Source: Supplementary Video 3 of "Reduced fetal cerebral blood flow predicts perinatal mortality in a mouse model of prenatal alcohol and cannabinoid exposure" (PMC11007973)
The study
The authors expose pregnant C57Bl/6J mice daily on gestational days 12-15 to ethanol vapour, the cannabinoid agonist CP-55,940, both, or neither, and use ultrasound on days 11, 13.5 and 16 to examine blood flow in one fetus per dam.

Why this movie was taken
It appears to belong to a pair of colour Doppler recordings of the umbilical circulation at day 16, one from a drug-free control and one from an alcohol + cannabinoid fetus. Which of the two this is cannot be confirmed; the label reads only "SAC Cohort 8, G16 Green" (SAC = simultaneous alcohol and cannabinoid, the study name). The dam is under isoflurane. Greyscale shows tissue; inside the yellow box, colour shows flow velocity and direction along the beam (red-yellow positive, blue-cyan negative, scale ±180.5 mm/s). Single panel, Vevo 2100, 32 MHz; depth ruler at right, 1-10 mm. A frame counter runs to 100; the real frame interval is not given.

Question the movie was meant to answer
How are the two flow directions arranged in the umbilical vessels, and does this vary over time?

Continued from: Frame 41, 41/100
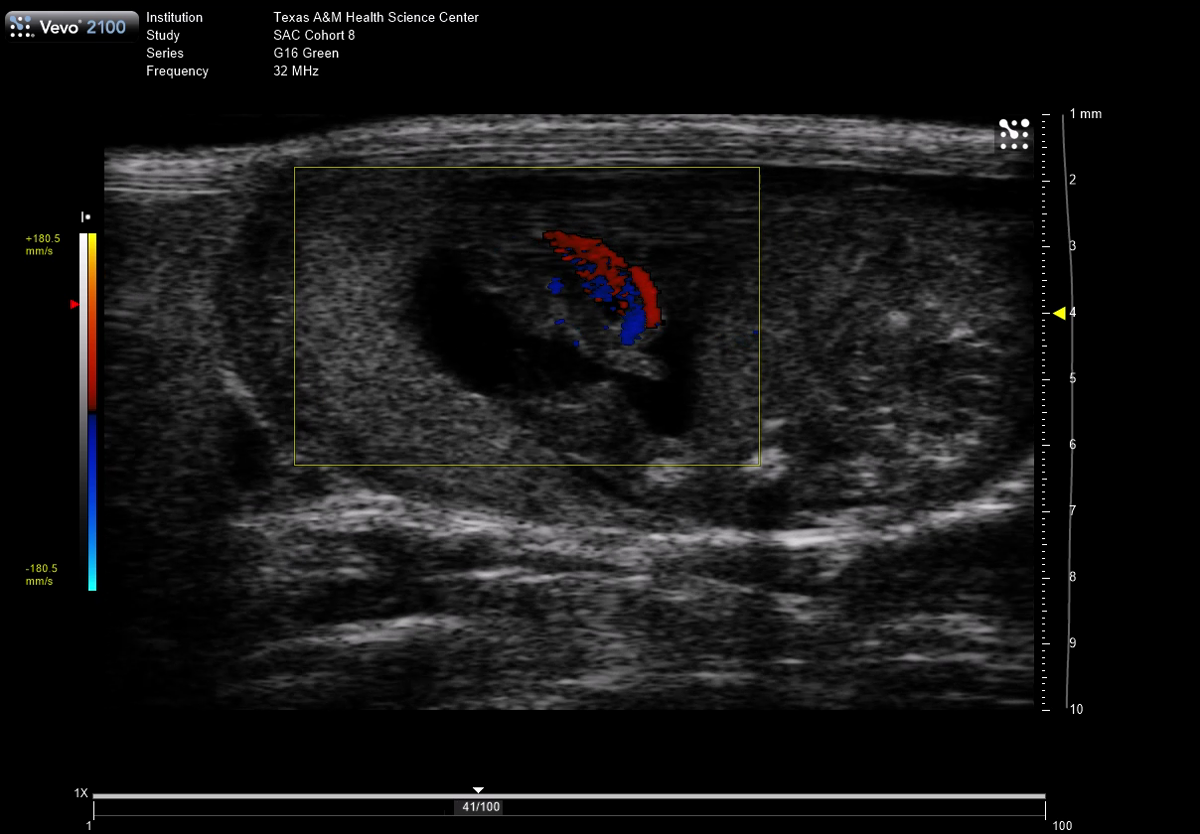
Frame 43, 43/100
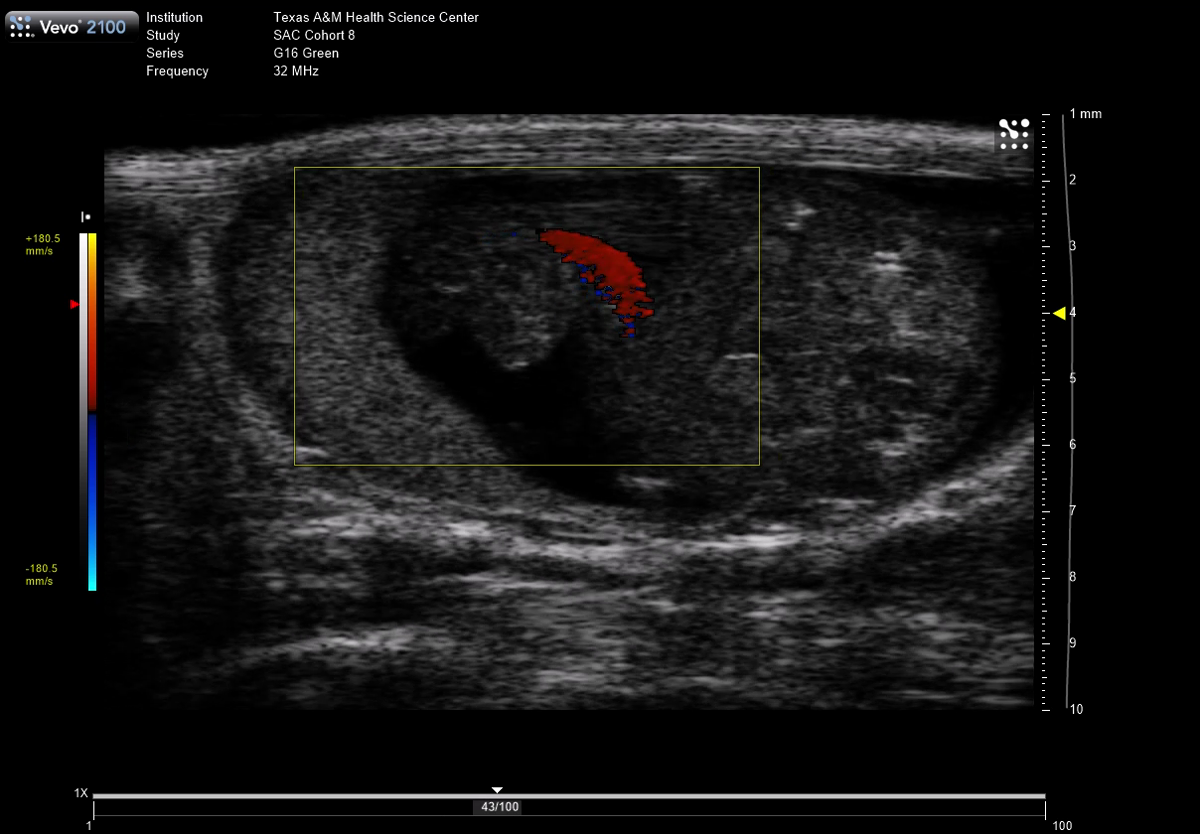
The conceptus probably swings back as the dam's breath ends. The section shifts modestly for one frame, then changes abruptly. The fluid cleft between the cord and the presumed fetal trunk closes, the echogenic structure beneath the vessels gives way to a rounded mass bordered by fluid, and the trunk shows a different set of skeletal echoes. The maternal tissue shifts too, so passive displacement again explains this better than fetal movement.

The presumed vein carries flow throughout, its broken middle filling in to form a broad positive band. Meanwhile the compact negative patch at its deep end shrinks before the abrupt shift, then is reduced to flecks. Because that first decline comes while the fluid and fetal landmarks keep much the same arrangement, a fading arterial pulse seems somewhat likelier than changing alignment, though the later loss could be either. The positive stream keeps nearly the same place while the surrounding anatomy changes, so colour averaging may be holding some earlier flow signal.

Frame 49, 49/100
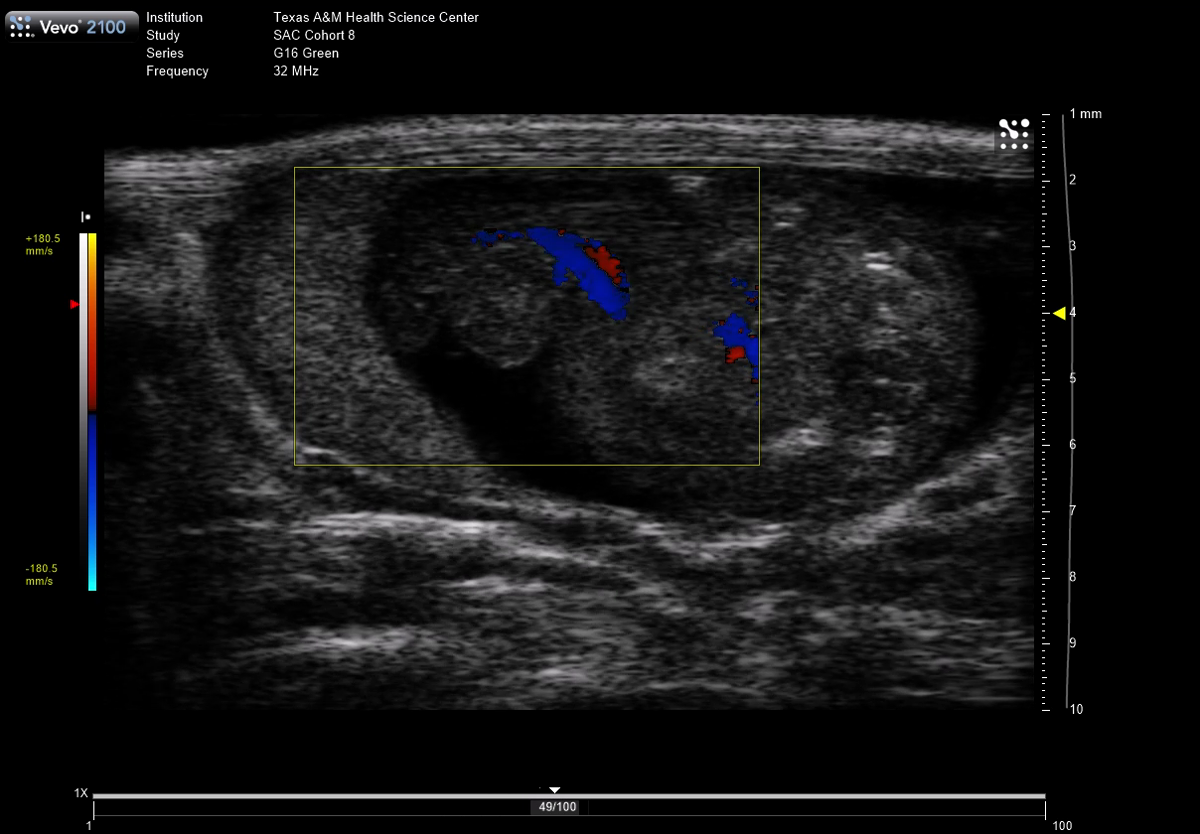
The fetal heart probably sends another pulse into the umbilical artery, now that the dam's breath has ended. The conceptus settles over the first three frames. The fetal and maternal outlines then hold still while the inner, negative stream jumps from flecks to a broad band in a single frame and widens further in the next. Such a steep rise in quiet tissue is the clearest cardiac signature so far.

The presumed vein flows throughout but narrows in the frames before the surge, then shrinks to a thin positive patch along the outer edge. Part of its former place now reads negative, so the arterial signal probably takes over shared pixels at the peak, adding to a slowing of venous return that began earlier. The surviving positive strip argues against one vessel reversing.

Inside the presumed trunk, negative flow starts as a speck about two frames before the arterial band, is already strong as that band appears, and becomes mixed in sign as it persists. This repeats the earlier order, strengthening the case for a heart chamber or large vessel upstream of the cord, though the colour box cuts it off.

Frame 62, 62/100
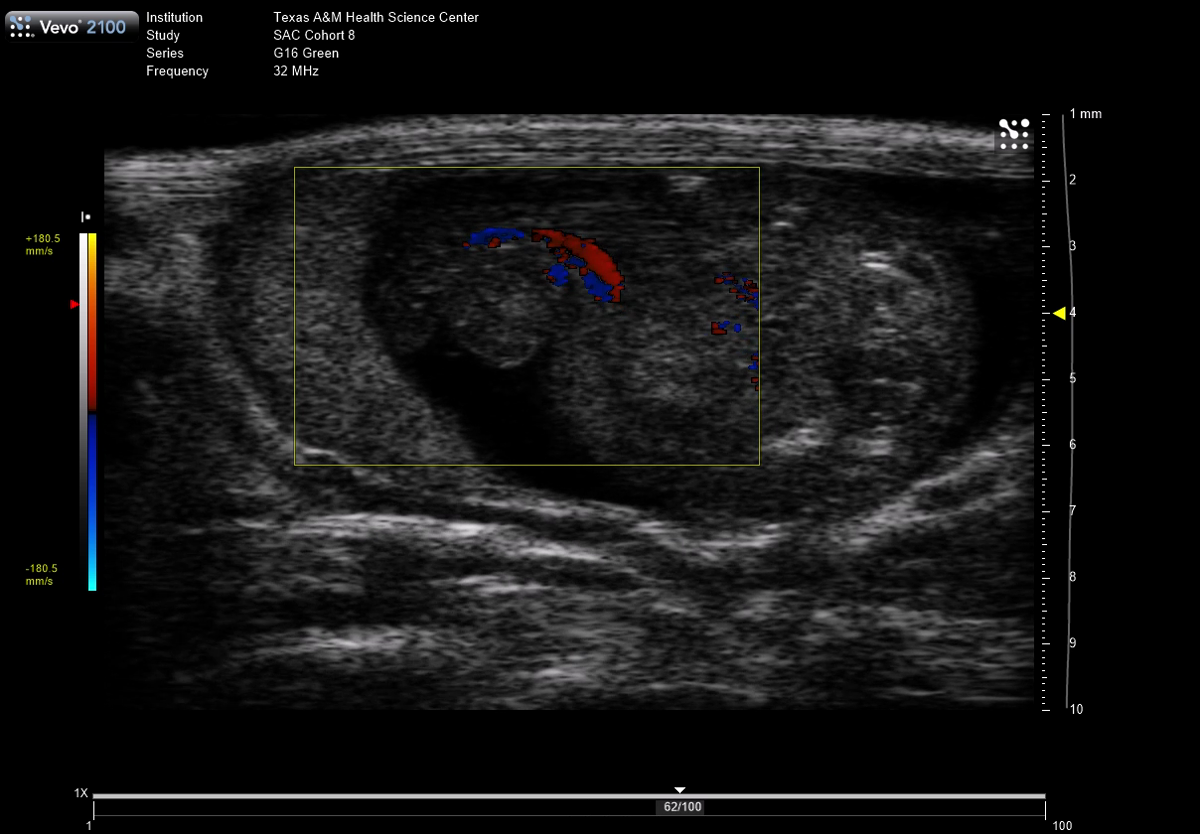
The umbilical artery carries one full pulse cycle while the dam is between breaths, the cleanest evidence yet that the fetal heart sets its rhythm. Fetal and maternal outlines barely move as the inner, negative stream shrinks from its broad band to fragments over about six frames, surges again within two, and then falls back. The two peaks lie eight frames apart, but the unknown frame interval rules out a heart rate. Fragments persist between beats, so some forward flow probably continues near the detection threshold, although colour averaging could prolong them.

The presumed vein never stops, but it pulses too. It is thinnest at the arterial peaks, broadest about four frames later, and shrinks again by clock 54, before the artery returns. The segment past the shallow bend swells and shrinks with it, which supports one vessel crossing the bend. In human cords and fetal sheep, venous oscillations opposite in phase to the artery are reported (PMC13607996), and atrial contraction could also hold back return.

In the presumed trunk, a deep negative patch strengthens a frame or two before the surge, while a shallower one is strongest midway between pulses, as the vein is. They are probably different vessels.

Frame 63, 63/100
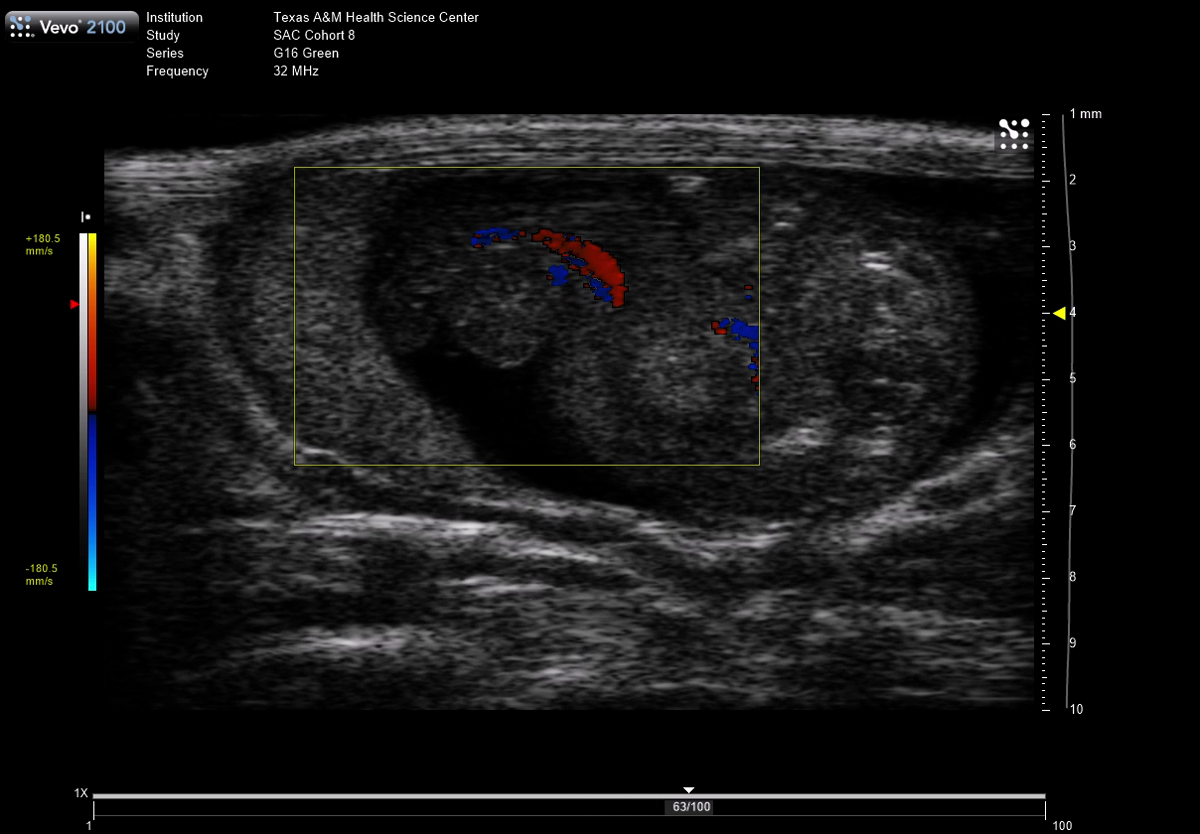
The fetal circulation is probably late in the beat: the umbilical artery is still running down while flow picks up again in the presumed trunk. Fetal and maternal outlines hold still, so breathing explains little of this. The arterial fragments along the inner side of the cord thin slightly, but the presumed vein carries a continuous positive stream with no clear change.

In the trunk, the mixed-sign flecks nearer the surface mostly vanish, while a compact negative patch grows just deeper, against the edge of the colour box. Negative flow rising while the artery is weak fits the order seen before earlier pulses, as if a heart chamber or large vessel were filling ahead of ejection. The change of site could mean neighbouring chambers or vessels active at different phases, but that is a guess. One frame could also be flicker near the detection threshold; a following arterial surge would support the cardiac reading.

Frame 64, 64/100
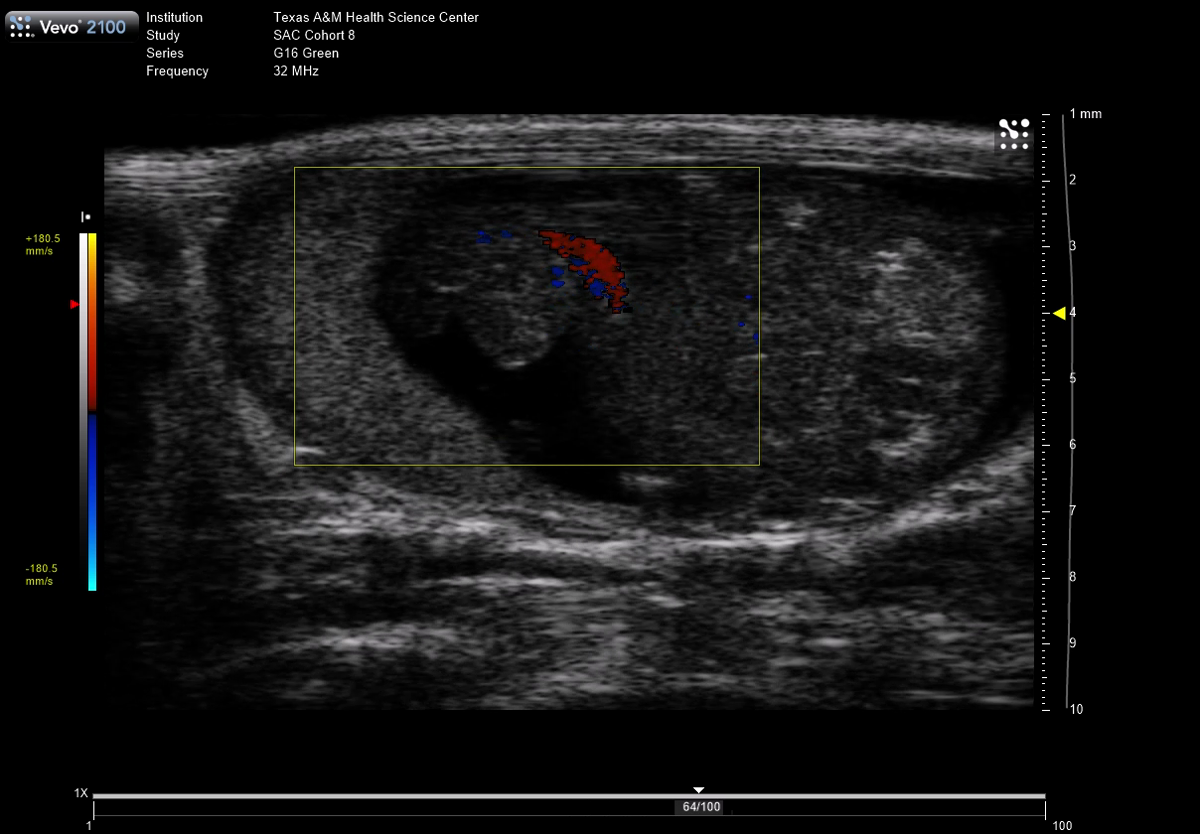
The dam probably takes a third breath, again carrying the conceptus through the scan plane. In one frame the amniotic fluid cleft widens between the rounded mass beneath the cord and the presumed fetal trunk, the trunk shows different skeletal echoes, and the maternal layers below the uterus rearrange too. The breaths begin about 24 frames apart, and that regularity favours a breathing rhythm over fetal movement. If the eight-frame arterial spacing is a true beat, the fetal heart beats about three times per breath, a plausible ratio under isoflurane.

The presumed vein still carries its continuous positive stream, with arterial fragments beside it. Flow past the shallow bend and the negative patch in the trunk both drop to specks. Because the plane has moved, neither loss can be read as a cardiac phase, and the trunk's rise in the last note can no longer be tested cleanly against a following arterial surge.

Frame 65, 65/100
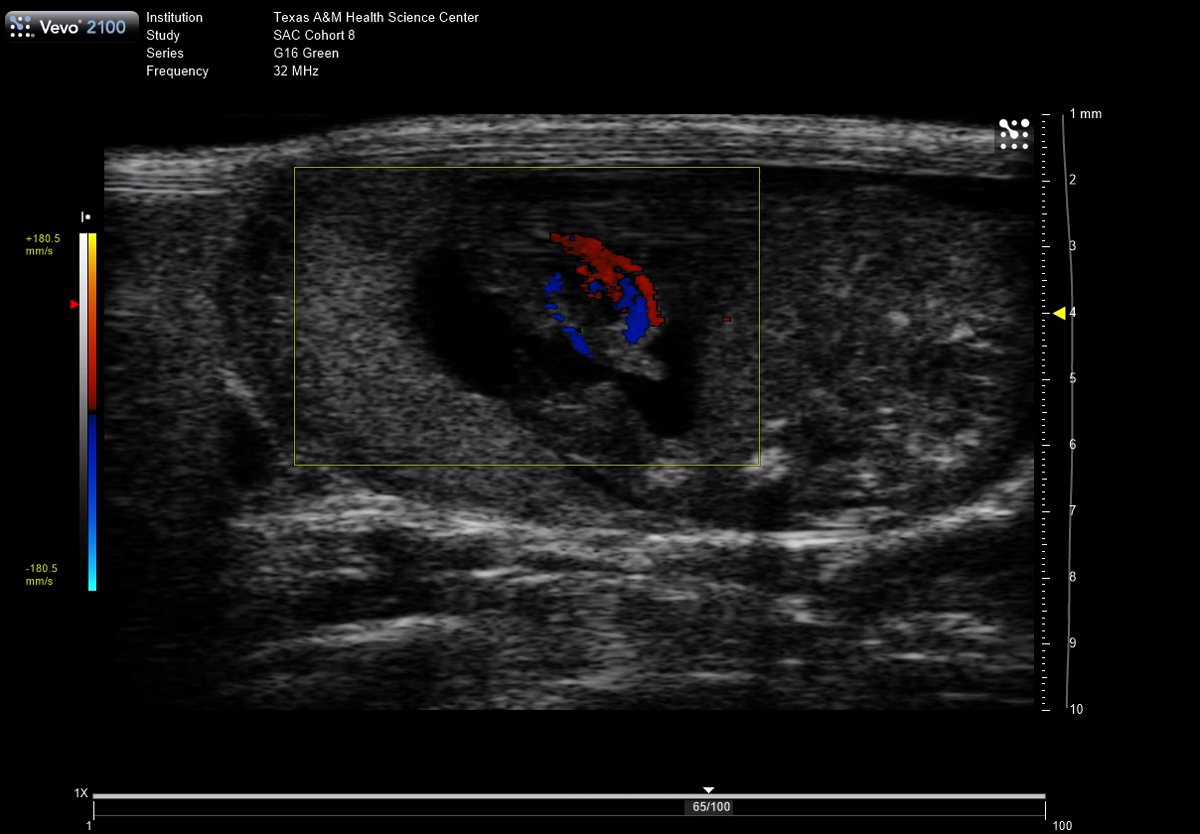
The dam's breath probably carries the conceptus further through the scan plane. Amniotic fluid now lies on both sides of the echogenic structure beneath the cord, the presumed fetal trunk shows a new pattern of echoes, and the maternal layers rearrange again. This resembles the far point of both earlier breaths, so passive displacement remains the best reading.

The presumed vein keeps flowing, and its deep end shifts by roughly 0.6 mm with the anatomy, so colour averaging is not simply holding old signal there. Beside that end, the arterial specks become a compact negative patch, while the fetal-side cluster lengthens into a broken arc along the echogenic structure. Similar patches appeared in the earlier breaths, so alignment with the beam probably shapes them. But this frame lies exactly eight after the last still-tissue peak, so an arterial pulse is due and probably contributes as well. The arc could be a cord loop, but that is a guess.

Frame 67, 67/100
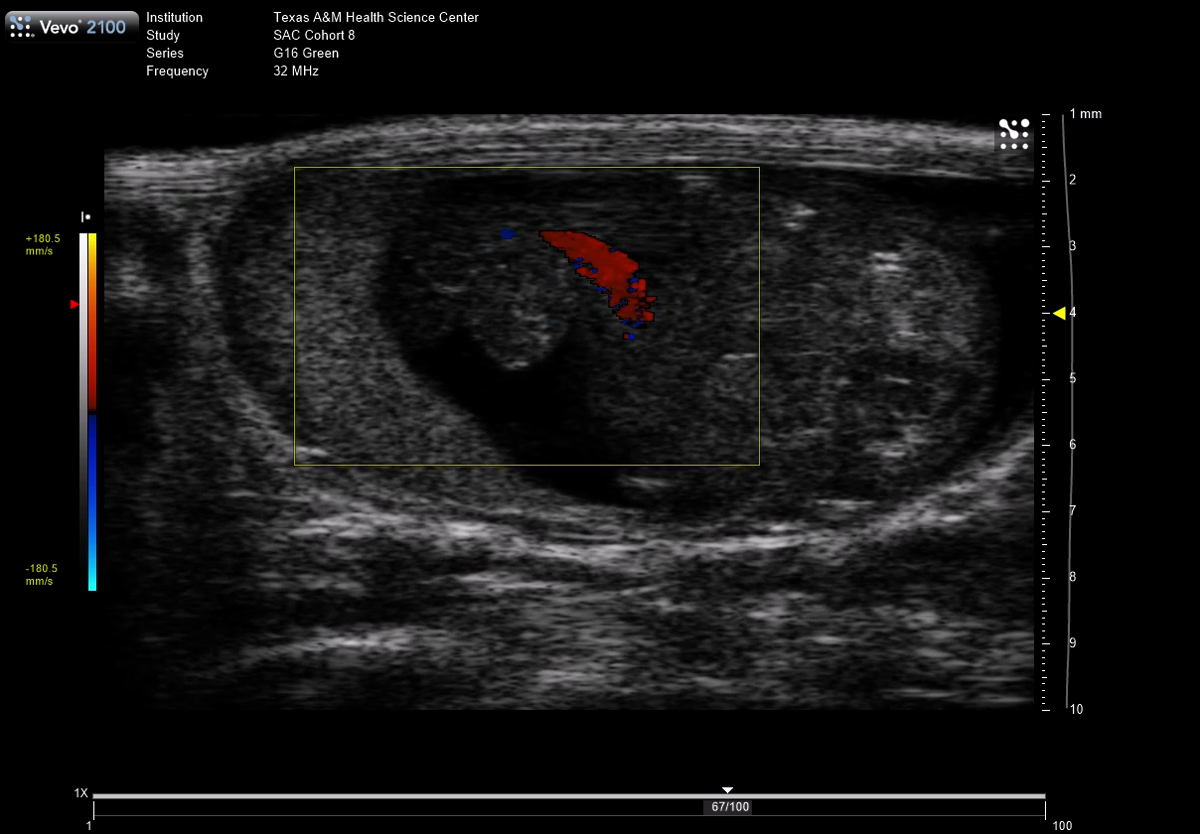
The dam's third breath is probably ending, letting the conceptus fall back toward its resting position. The return is uneven: fetal and maternal echoes shift moderately for one frame, then rearrange more strongly. The fluid beside the cord's deep end gives way to the presumed trunk, and the echogenic structure beneath the cord again gives way to a rounded mass with fluid below it. This is the same sequence as after the second breath, which supports a passive, reversible displacement.

The presumed umbilical vein flows throughout, its gaps filling first and its stream then broadening as negative signal falls to flecks. The compact negative patch and the fetal-side arc both shrink by about half before the larger shift. That first decline is close to the fall seen one frame after a peak in still tissue, so a pulse running down after clock 65 probably explains part of it, with changing beam alignment removing the rest. The artery is sparse again, so a surge in quiet tissue near clock 73 would support the eight-frame spacing.

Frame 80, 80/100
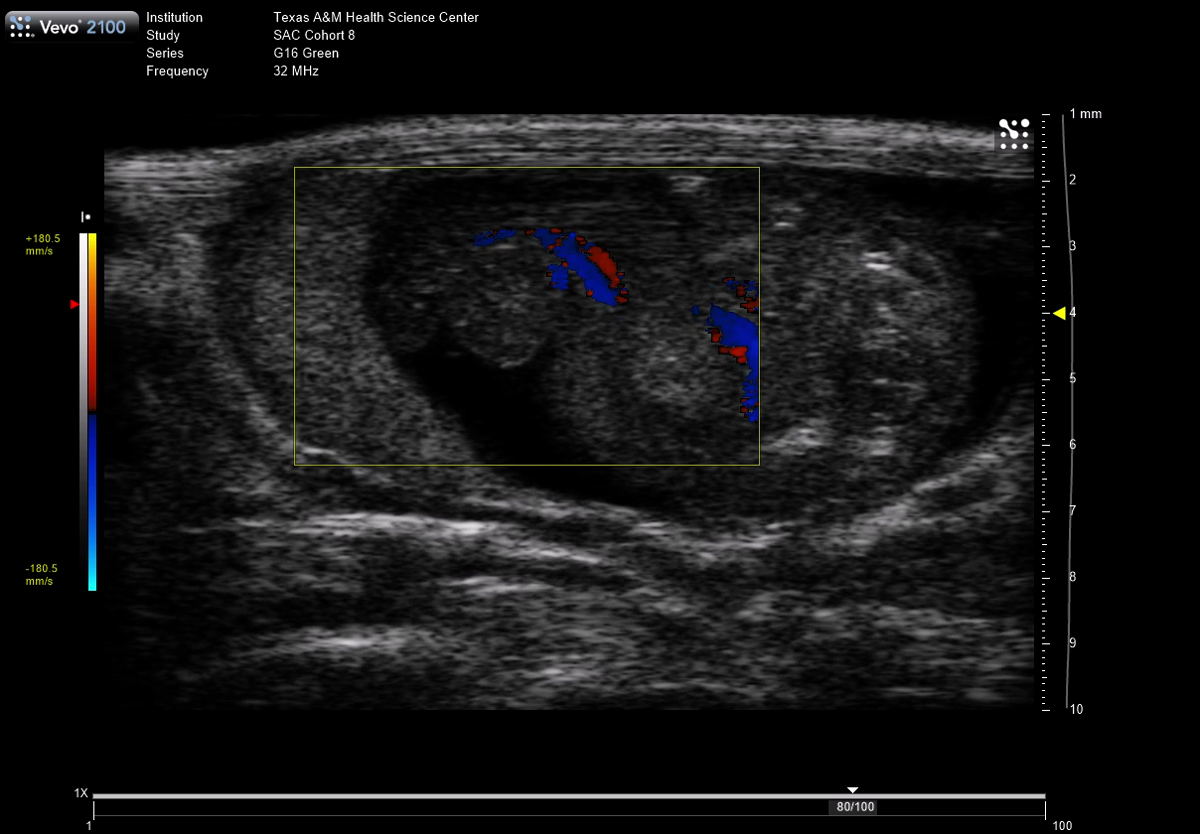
The fetal heart probably sends two pulses through the umbilical artery in succession while the dam is between breaths. The conceptus settles within about three frames, then fetal and maternal outlines hold nearly still. The inner, negative stream grows from specks to a broad band at clock 73, falls to fragments by clock 79, and jumps to a broad band again now. The first peak lies sixteen frames after the one at clock 57, room for two eight-frame beats, so the negative patch at clock 65 was probably a pulse coinciding with the breath; the same count reaches back to the patch near clock 41.

The presumed vein flows throughout. It is thin at the first peak, broadest three to four frames later, and already shrinking at clocks 78-79 while the artery is only fragments, so its own flow probably varies within the beat.

In the presumed trunk, the deep negative patch appears before the first surge, is nearly full one frame before the arterial peak and, edged by positive flow, is strong again now. A positive patch is largest there just before the second surge. This supports a shared cardiac drive, and a heart chamber, an outflow vessel or the aorta would fit.

